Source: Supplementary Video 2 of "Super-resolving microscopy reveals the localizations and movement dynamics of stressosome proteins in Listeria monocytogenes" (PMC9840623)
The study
The authors use single-molecule super-resolution microscopy in live bacteria to find where proteins of the stressosome, a large stress-sensing complex, sit and how they move.

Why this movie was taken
To show where RsbR1, a stressosome protein, is found in living cells over time. RsbR1 carries the photoconvertible fluorescent protein mEos3.2. Cells lie immobilized under an agarose pad; a 405 nm laser photoconverts mEos3.2 and a 561 nm laser excites it. The orange-to-white signal is the reconstructed positions of single mEos3.2-RsbR1 molecules, overlaid on a grey phase contrast image of the cells. Strain and expression are not stated for this movie; probably wild-type background with the fusion on a plasmid together with rsbS and rsbT. Single panel. The printed clock runs from 1.4 to 18.4 min in about 13 distinct images, probably each pooling about 5,000 camera frames (roughly 1.4 min). Scale bar 3000 nm. The large pale disc near the centre is not explained.

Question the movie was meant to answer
How is RsbR1 distributed within the cells, and does its distribution change during imaging?

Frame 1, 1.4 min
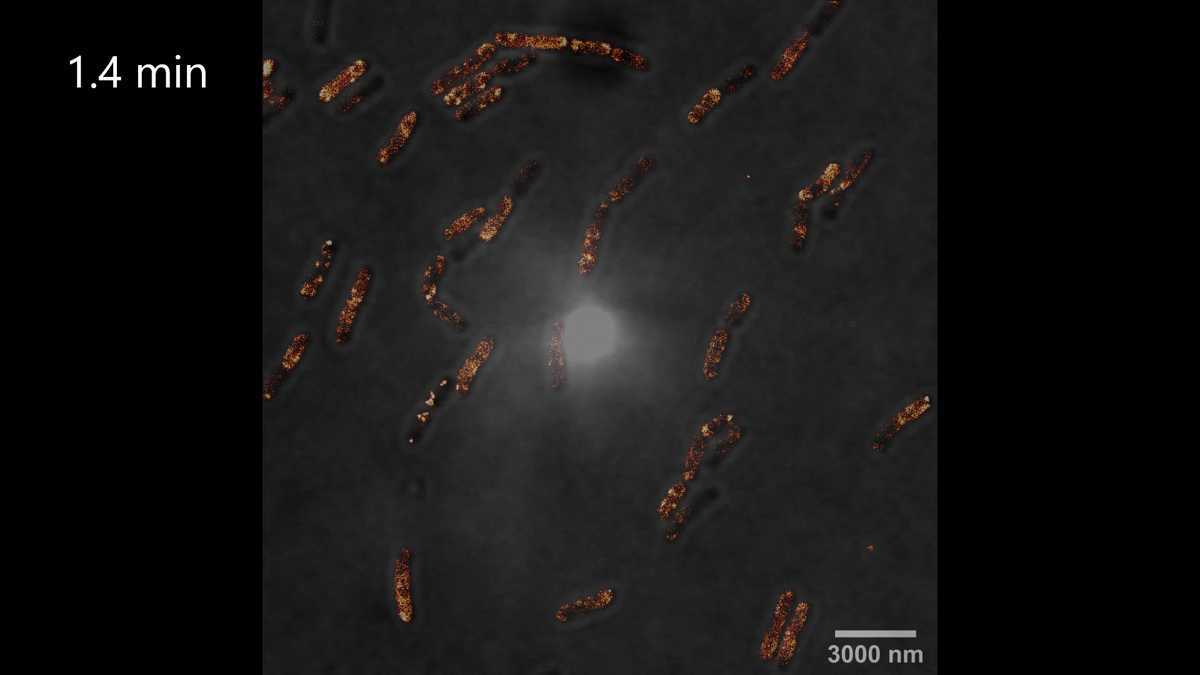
Listeria monocytogenes senses stress through the stressosome, a megadalton complex in which RsbR1 and its paralogues assemble with the scaffold protein RsbS and hold the kinase RsbT. In the accepted model, largely from Bacillus subtilis, stress makes RsbT phosphorylate RsbR and RsbS and leave; RsbT then activates RsbU, and the partner switch through RsbV and RsbW frees the sigma factor SigB. A membrane miniprotein, Prli42, binds RsbR1 and has been proposed as an anchor (PMC6614362), yet fractionation of growing Listeria finds most RsbR1 in the cytosol (PMC7705745). The movie asks where RsbR1 resides, and whether imaging itself, with its laser light, redistributes it.

At the start, RsbR1 is spread through the body of most rods: mEos3.2 localizations fill cells without a consistent membrane outline or preferred pole. Pooling over a minute or so would blur mobile molecules, so this spread could combine free protein and diffusing complexes. Some cells already have dense patches, often at an end; the short rod at left has one at each pole, and a rod at the far right has a compact polar spot. One slender body left of centre, pinched at its middle like two daughters, holds RsbR1 in a few compact clusters with little signal between. A few rods are nearly unlabelled, which could mean uneven expression or that few of their molecules have been converted yet. Whether the clusters are grouped stressosomes or aggregates cannot be told yet.

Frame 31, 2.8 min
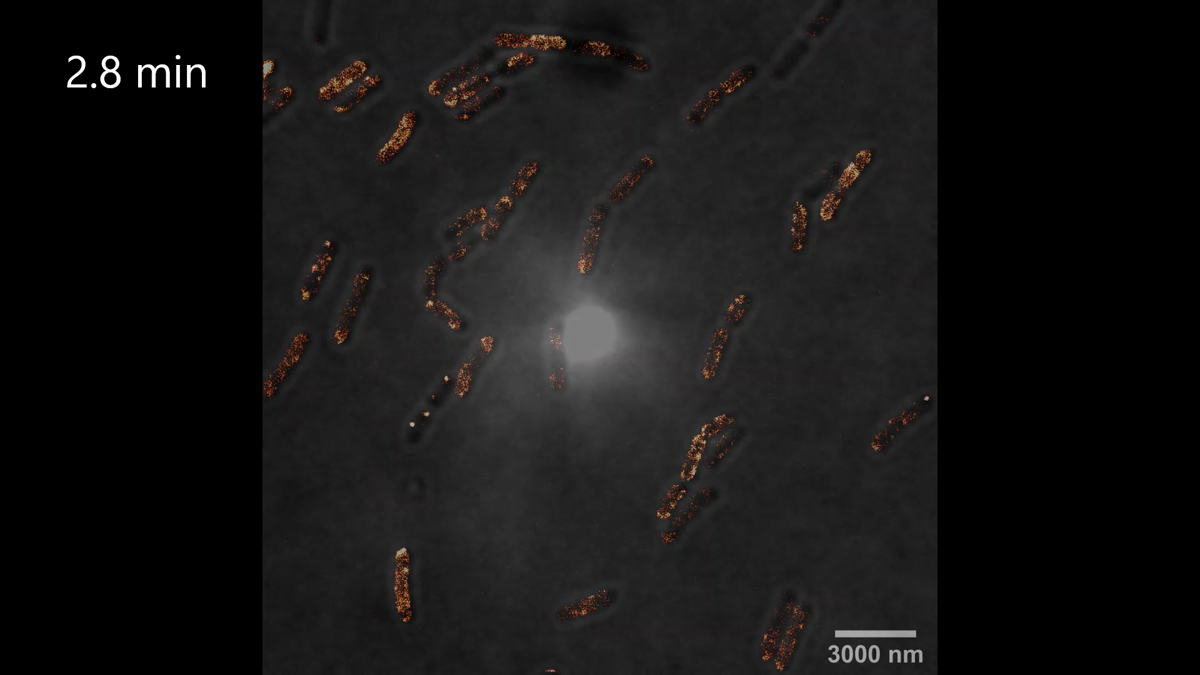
RsbR1 begins to look less evenly spread: in most rods the diffuse mEos3.2 localizations thin out, while denser patches remain or appear near some cell ends. The long rod at left, filled along its length before, now has its densest signal at one end, and the cell beside the pale disc has two patches separated by a sparse middle. This could mean complexes gathering near the poles, but bleaching of the mobile pool would also unmask slower clusters already there. The short left rod keeps a spot at each pole, and the far-right rod keeps its polar spot as its body dims, so these assemblies probably move little over a minute or more. The slender pinched body still has compact spots.

Several nearly unlabelled rods now yield many localizations, while some well-labelled ones at upper right have almost emptied. That is probably too fast for new synthesis and mEos3.2 maturation, so uneven photoconversion and bleaching likely contribute, and signal density does not report RsbR1 abundance directly.

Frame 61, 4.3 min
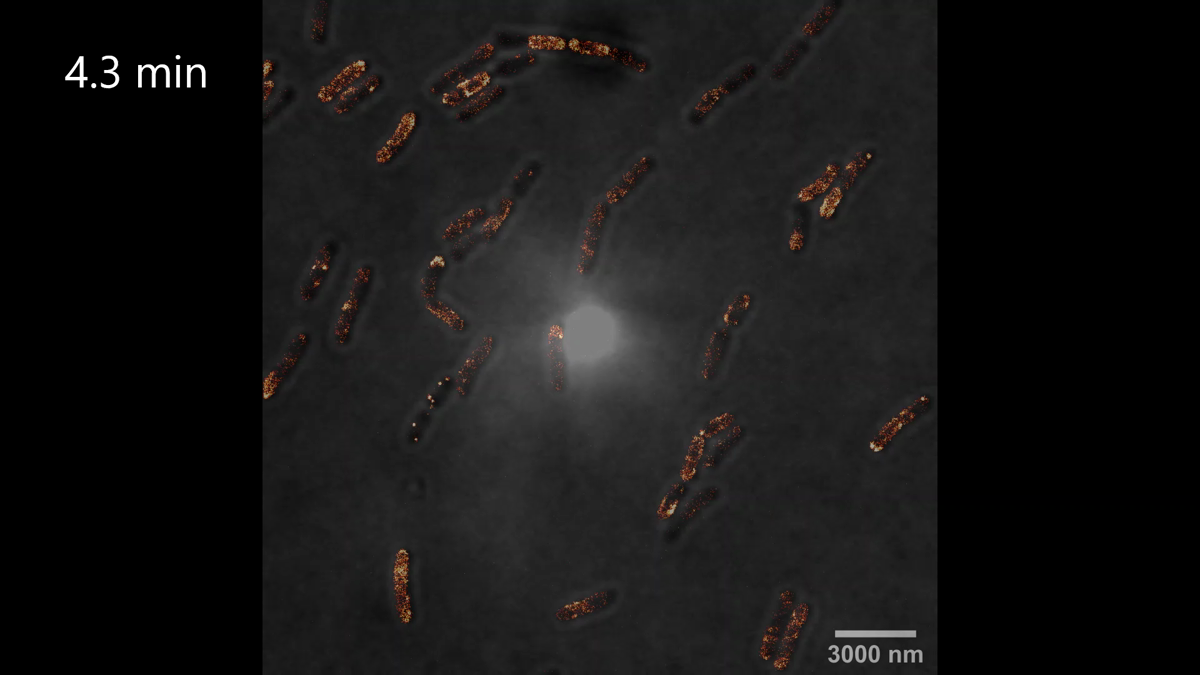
RsbR1 is changing position within single cells over about a minute and a half, with no common direction, so a steady gathering at the poles now looks less likely. The long rod at left swaps its dense end for a patch near mid-cell, the short rod beside it loses both polar spots, the upper cell of the bent chain gains a compact polar cap, and the cell beside the pale disc now concentrates signal at one pole. The far-right rod keeps a dimmer spot at the same pole while its opposite end becomes dense, so some assemblies do stay put while signal elsewhere in the cell changes.

In the upper-left cluster, one rod briefly shows RsbR1 along both sides and both ends of one compartment around a sparse interior. Slow complexes may be pausing on the membrane or being pushed outward by the nucleoid. Because each image samples newly converted mEos3.2 molecules, different assemblies lighting up in turn would look similar. The slender body still holds RsbR1 in compact clusters, though individual spots differ, which fits aggregates or tightly confined complexes. Neighbouring rods again brighten or empty independently.

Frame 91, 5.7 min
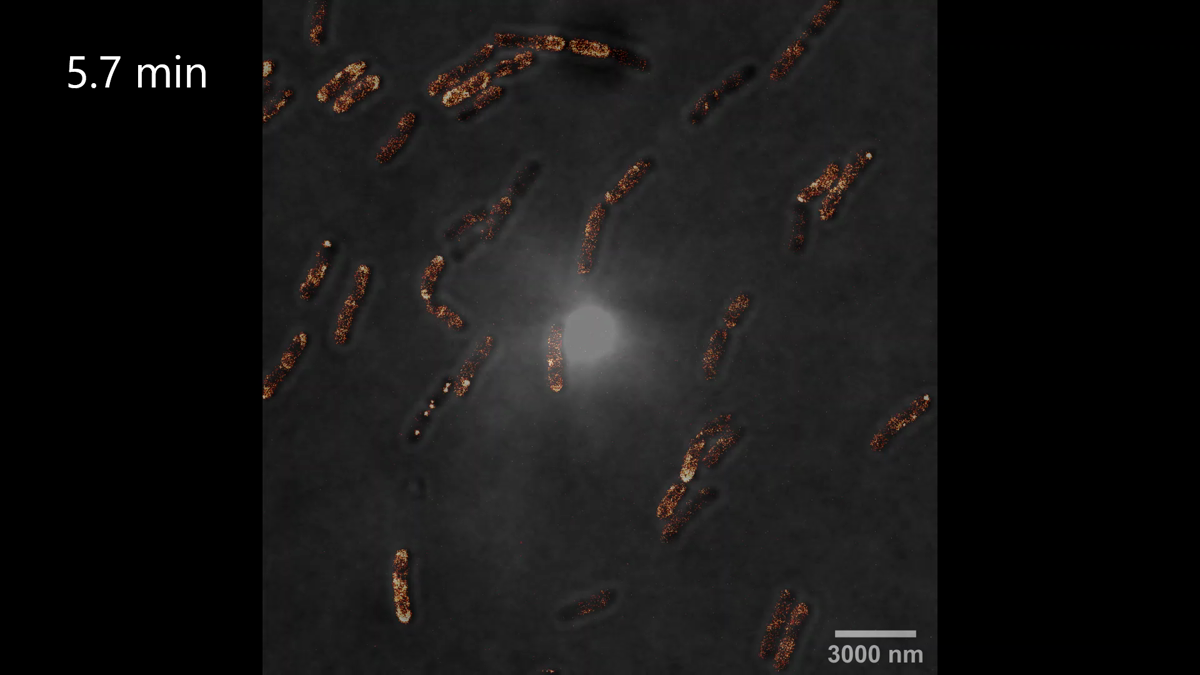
RsbR1 returns to some of the sites it occupied before. The short rod at left regains a compact spot at the pole that held one at 1.4 and 2.8 min and was empty at 4.3 min, and the far-right rod's spot brightens at the pole where it had dimmed. Either a complex stays at such a pole and is unseen between photoconversions, or complexes keep coming back to it. Ends may hold large complexes because the nucleoid leaves more room there, as shown for other large complexes in Escherichia coli (PMC5966378), or because a membrane partner retains them.

Other cells rearrange. The upper cell of the bent chain keeps a smaller polar patch, refills its body and adds a dense patch where it meets its neighbour, and the cell beside the pale disc shifts its dense signal from one pole to the opposite half. A rod at upper right has a spot at its tip, as at 4.3 min, and the slender body keeps its string of clusters, so some assemblies may be confined. Diffuse signal also refills many rods, arguing against progressive bleaching of the mobile pool so far.

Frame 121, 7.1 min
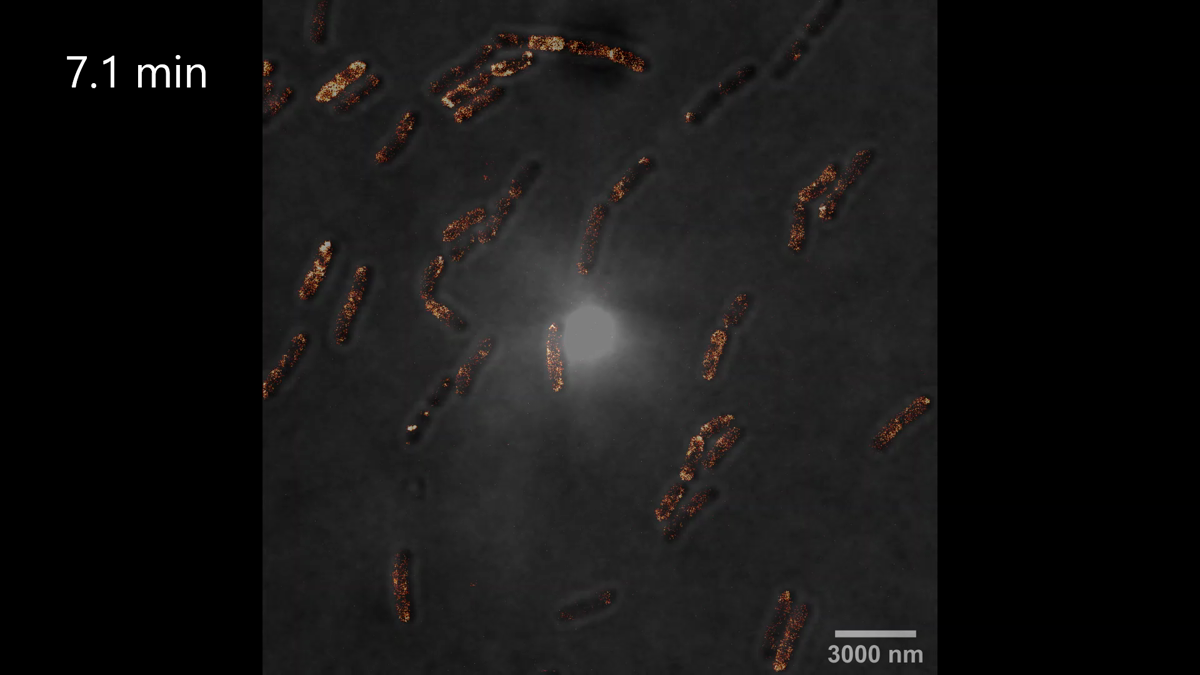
RsbR1 still redistributes cell by cell, with no shared drift toward poles or mid-cell. In the bent chain, the upper cell loses its patch at the junction, while the lower cell's signal concentrates in the half facing it. The lone rod at lower left loses its dense ends. The cell beside the pale disc now has more localizations along one side, and a cell in the upper-left cluster shows RsbR1 along one flank and around its far end; both could reflect complexes near the membrane or pushed aside by the nucleoid.

The upper-right rod loses its tip spot, so that site was not lastingly visible; the short rod at left keeps its polar spot and the far-right rod keeps denser signal at its tip. In the slender body, most clusters fade while one in the far half stands out at about the place it occupied at 5.7 min, as expected if fixed assemblies light up in turn.

Within the upper-left pair, one rod brightens as its neighbour dims. Random conversion in a large pool should average out, so probably each image samples few mEos3.2-RsbR1 molecules per cell, each localized repeatedly as it diffuses.

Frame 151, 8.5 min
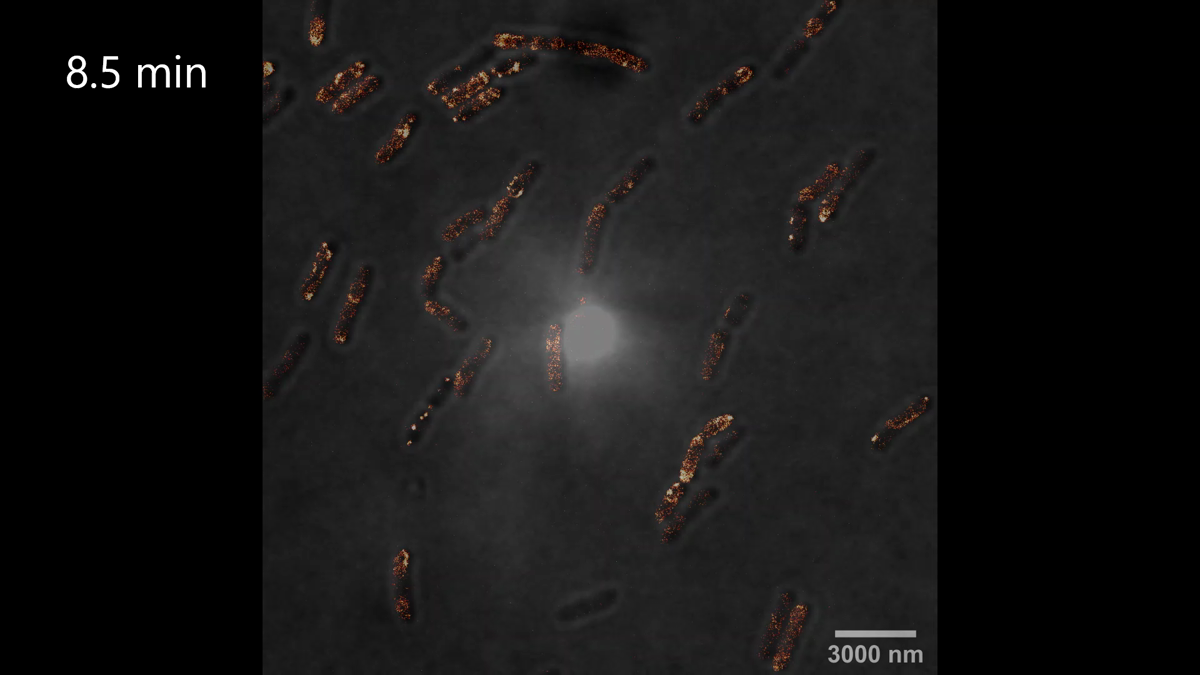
RsbR1 again traces an envelope-like pattern in single cells: near the middle of the field, the upper cell of a short chain carries mEos3.2 localizations along its outline, with a dense arc at the end facing its neighbour and a sparse interior, and a rod at upper right shows a loop at its far end. Single cells showed similar outlines at 4.3 and 7.1 min. Across the straight rods, signal is now weaker along the midline than along the flanks, by roughly 10 to 25%, whereas protein filling a rod evenly would be densest along the midline. So beyond the striking cells there is a modest bias toward the periphery, though far from a membrane-only pattern. Complexes held at the membrane would produce it, with Prli42 a candidate anchor, but a nucleoid excluding large complexes could do the same.

The short rod loses much of its polar spot and now shows a compact patch at its opposite pole. The cell beside the pale disc loses its one-sided signal, so such patterns are short-lived within a cell. The slender body again shows several separate clusters, some at sites used before, which supports confined assemblies lighting up in turn. Some rods nearly empty while others refill, so sampling still varies from cell to cell.

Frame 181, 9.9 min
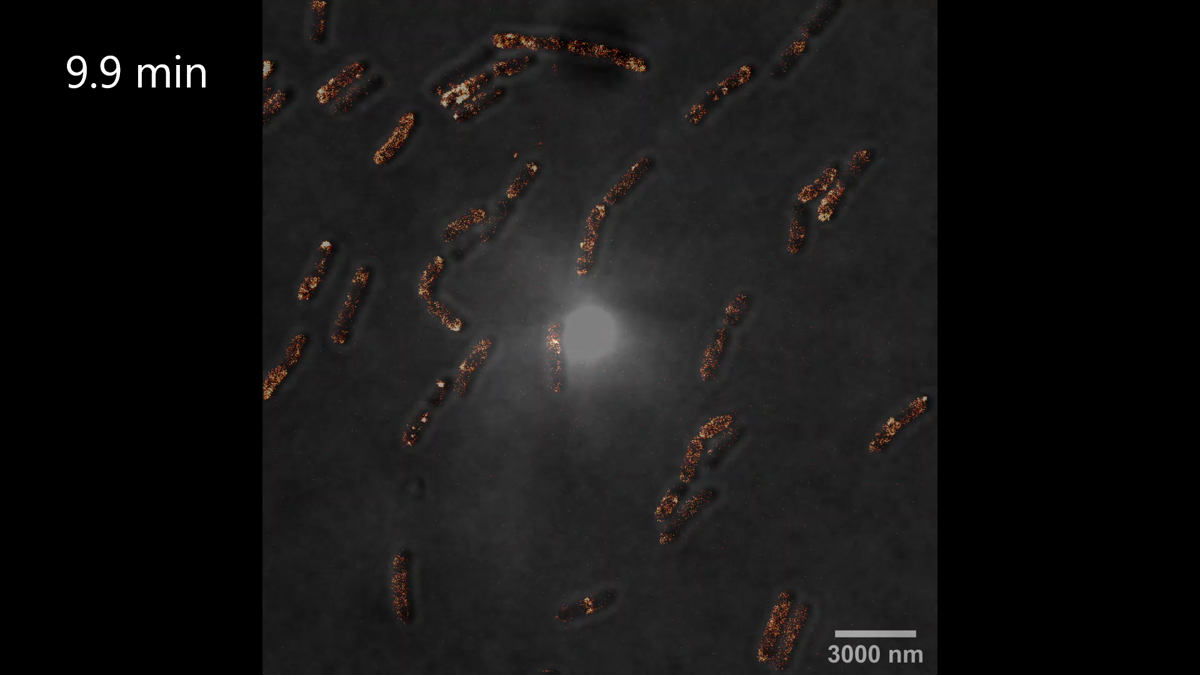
RsbR1 loses the envelope-like pattern in the upper cell of the short chain within one image: localizations now run through its body, with a compact spot at the pole away from its neighbour. The arc therefore probably came from a few slow complexes lingering at the periphery rather than a fixed coat, although a different sample of converted molecules could also hide a coat.

Poles are recurrent sites in some cells. The short rod at left again has a strong spot at the same pole, where RsbR1 has been dense in six of seven images so far, and the far-right rod has had extra signal at one tip in every image. Such recurrence at one pole is more easily explained by a complex held there, seen when its mEos3.2 is converted, than by chance visits. The lower cell of the bent chain behaves differently, shifting its dense signal from the junction to its far end; a complex could cross a cell this short within the interval, but different complexes being converted in turn would look the same.

The nearly empty rod near the bottom now shows a small mid-cell cluster, so it does contain RsbR1. The slender body keeps discrete clusters but has more signal between them, so its cytoplasm is not devoid of mobile protein.

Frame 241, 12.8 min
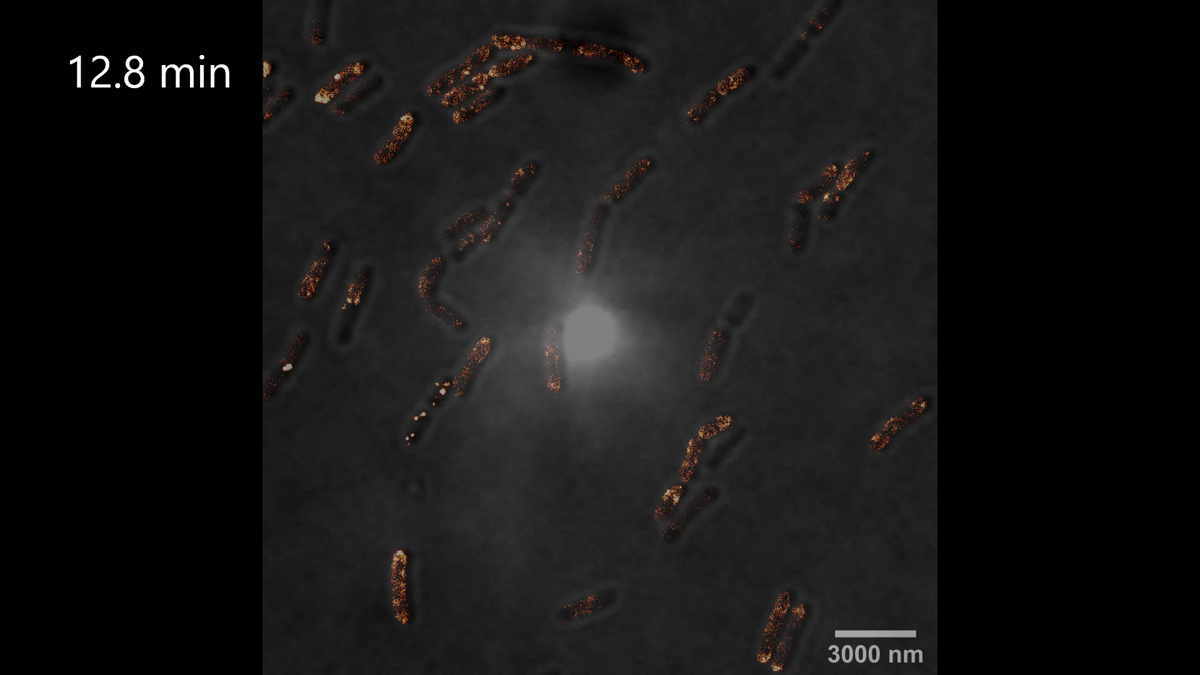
RsbR1 now appears on only one side of mid-cell in some rods. The long left rod, next to the short one, has over 90% of its mEos3.2 localizations in one half, with a dense patch ending abruptly at mid-cell, and the chain right of the pale disc has one compartment nearly empty while the other stays faintly labelled. Both were labelled along their full length at 9.9 min. The chain is visibly pinched in phase contrast, so its two compartments are probably daughters whose RsbR1 cannot mix. The long rod shows no clear pinch, so a closed septum there is only a guess; few converted molecules lingering in one half would look the same.

The rod at the left edge changes from filled to one compact mid-cell cluster, probably a nearly immobile complex, though repeated blinking of a few fixed molecules could look similar: single mEos3.2 molecules are often detected more than once (PMC7536177). The slender body again shows a string of clusters with little between them, several at the sites seen at 11.3 min. The short rod's polar spot persists through 11.3 min, then weakens. Several rods dim while others gain dense poles, so there is still no shared relocation.

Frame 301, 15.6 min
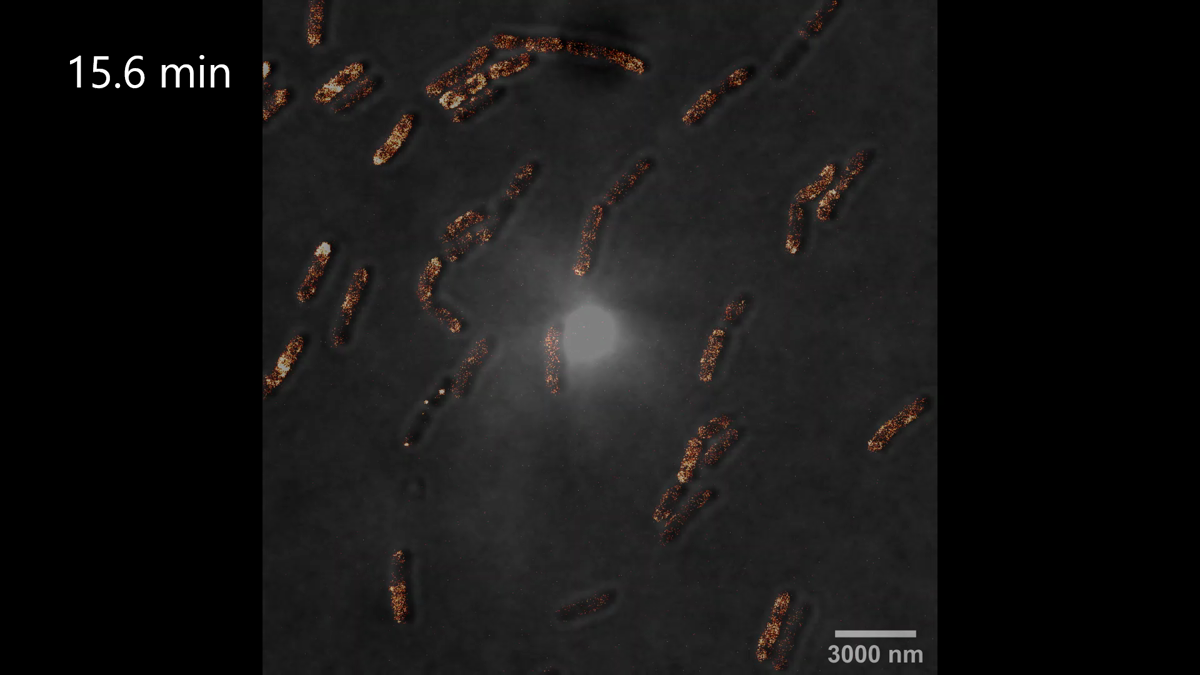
RsbR1 stays spread through most cells while a few assemblies hold their place for several minutes. The left-edge rod keeps its compact mid-cell cluster at 14.2 min, then shows a broader dense zone there as localizations refill its body. This fits a slow complex within a mobile pool, though repeated blinking remains possible. In the slender body, one cluster at a pole reappears at 14.2 and 15.6 min, and another about 0.5 µm from the opposite end has stayed within roughly 0.1 µm since 11.3 min, strengthening the case for confinement. The short left rod builds its recurrent polar spot into a dense cap over two images.

The long rod beside it now carries signal across mid-cell, so its earlier half-labelling may have been uneven sampling. The chain right of the pale disc shows both compartments labelled with a gap at the pinch, which fits division.

In the upper-left cluster, one rod shows RsbR1 in two closed loops around sparse interiors, with signal crossing the rod between them. Signal around two nucleoids, or along the envelopes of two daughters, would look like this. Many rods refill, so the mEos3.2 pool is not exhausted.

